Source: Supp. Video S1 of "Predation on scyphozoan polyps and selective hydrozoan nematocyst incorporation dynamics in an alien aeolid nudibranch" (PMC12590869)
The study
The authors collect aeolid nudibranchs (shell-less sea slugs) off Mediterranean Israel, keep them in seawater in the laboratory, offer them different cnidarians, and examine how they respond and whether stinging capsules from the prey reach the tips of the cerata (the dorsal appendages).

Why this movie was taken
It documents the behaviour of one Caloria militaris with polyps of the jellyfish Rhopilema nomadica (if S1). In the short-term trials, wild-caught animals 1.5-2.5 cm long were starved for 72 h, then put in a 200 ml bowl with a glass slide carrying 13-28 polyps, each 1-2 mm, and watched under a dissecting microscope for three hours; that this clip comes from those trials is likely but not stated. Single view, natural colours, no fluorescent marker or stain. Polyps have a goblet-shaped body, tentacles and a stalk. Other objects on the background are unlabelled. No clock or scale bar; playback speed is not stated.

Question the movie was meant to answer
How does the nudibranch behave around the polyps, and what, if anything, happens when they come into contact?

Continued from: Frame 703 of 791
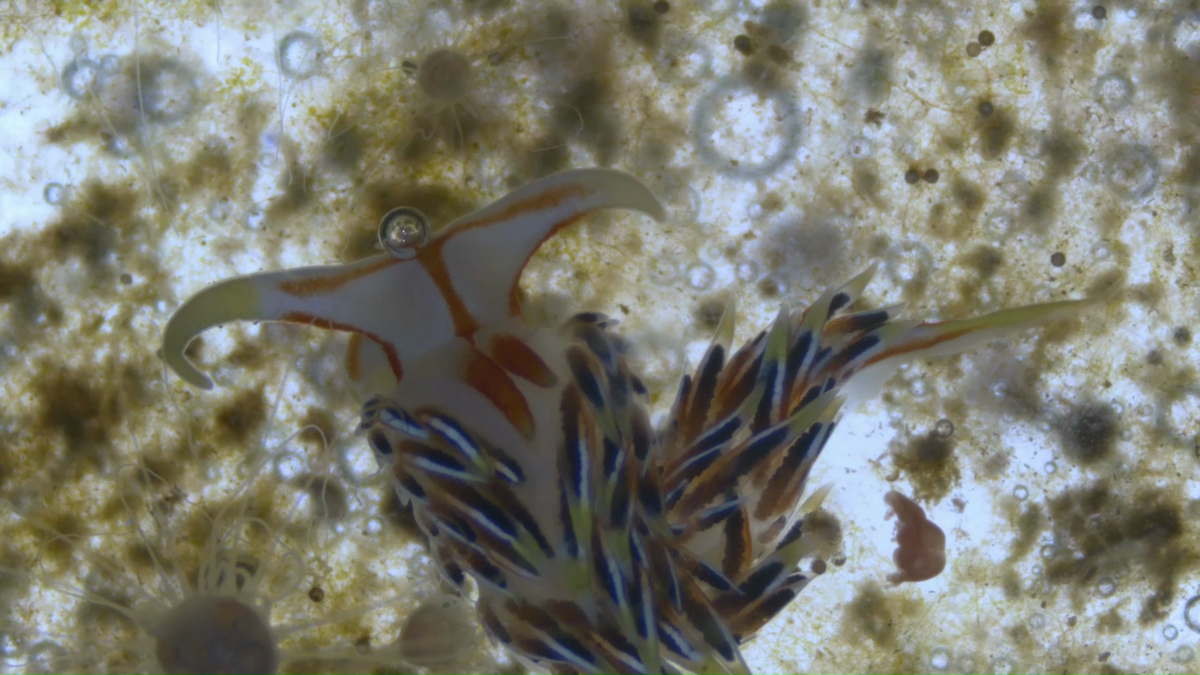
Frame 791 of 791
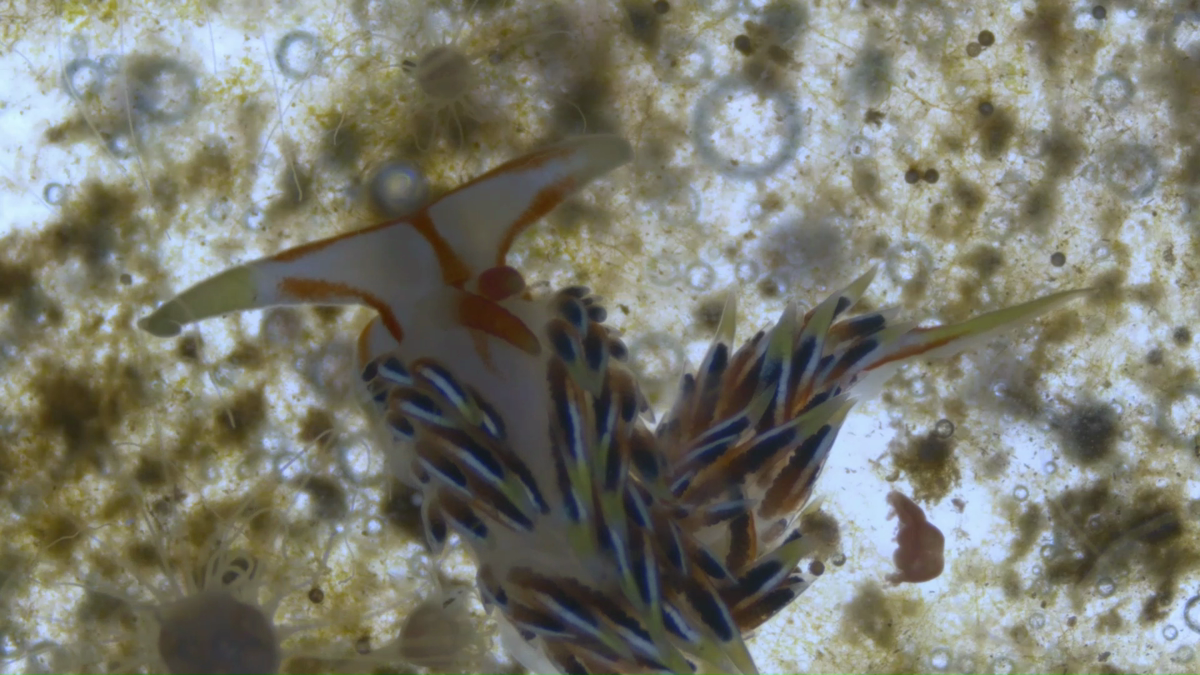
The slug ends the clip stretching its front body forward from the feeding site, with no trace of the polyp left there. The outer oral tentacle uncurls steadily until nearly straight, and the inner one loses its hook. The neck lengthens and bare skin opens between the front cerata groups, while the tail stays almost in place. Circular muscles probably squeeze the fluid-filled body forward as the tentacle muscles relax. With its mouth apparently free, the slug spreads its sensory tentacles again, as expected if it resumes searching. One rhinophore now looks short and round, probably tilted nearly end-on.

The bubble goes out of focus late and separates from the head, probably rising once nothing holds it. No tentacles or polyp body remain around or behind it.

The polyp ahead still keeps its tentacle crown, so the slug has not gone on to a second meal. The polyp beside the front cerata keeps its body, but its long strands near the oral tentacle and cerata thin out, and few reach that far at the end. They may have contracted after contact, swayed aside or left focus. There is no recoil or general bristling at any point, so any stings received did not drive the slug away.

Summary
*Caloria militaris* handles and most likely eats one polyp through neck, lip and oral-tentacle movements while its rear body stays anchored. Muscles probably work against body fluid to lengthen, shorten and bend the front. Only frame numbers are available, not real times.

The slug is nearly still to frame 17, turns its head by 29 and draws back by 35. It reaches forward to about 101, eases back slightly, then covers the polyp by 235. It pulls back by 263, regains that distance by 283 and holds to about 340. A quick pullback at 351-363 draws the polyp along with the head. The crown stays open until about 519. It is then reduced to a ragged tuft (527-547), a few stubs (557-569) and a scrap (585), and is gone by about 635. By 791 the slug stretches forward. It never crawls away.

The round object at the head is two things: a polyp, shown by its tentacle crown to about 519, and a gas bubble resting on its disc. The bubble outlasts the polyp, clings to the head and separates near the end. The prey species is not printed. Three files matching three listed films would make this the *Cassiopea andromeda* film rather than the *Rhopilema nomadica* one.

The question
The slug stays among open polyps, tests one with repeated advances and pullbacks (35-363), and then most likely eats it (519-635). The authors' circle (85-285) marks this polyp. The evidence is the loss of its crown toward the mouth, a pale bulge of probable lips, and bare debris afterward, while neighbouring polyps keep their crowns. Jaws and radula are hidden, so swallowing is inferred, and a stump under the head cannot be strictly excluded.

Pullbacks at 263 and 363 could reflect stings, distaste or tugging on prey. Cerata splay only locally and no strong recoil is seen, so the polyp's defences did not prevent the attack. Nothing here tests whether nematocysts reach the cerata.

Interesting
1. The polyp beside the front cerata keeps its tentacles spread near the slug, yet the slug shows no flinch. Slug mucus might limit nematocyst discharge, or there may have been no contact. Confidence is high that it stays open, low on cause. Test: touch polyps with mucus-coated and clean probes, film from the side and count discharged capsules.

2. The polyp ahead of the head narrows by about a tenth as the inner oral tentacle sweeps near it (351-365), then recovers by about 390. It may contract on touch, or be tugged. Confidence is moderate in the shape change, low in the cause. Test: touch single tentacles with a fine probe and measure body width, against untouched neighbours.

3. The pale body beside the large polyp looks like a goblet on its own tapering stalk, and a two-lobed knob hangs near the large polyp's stalk (135-267). These could be a smaller polyp and asexual buds; *Cassiopea xamachana* forms larva-like buds at the lower part of the calyx (PMC10808518). Confidence is low. Test: follow the knob for days to see whether it detaches and settles.

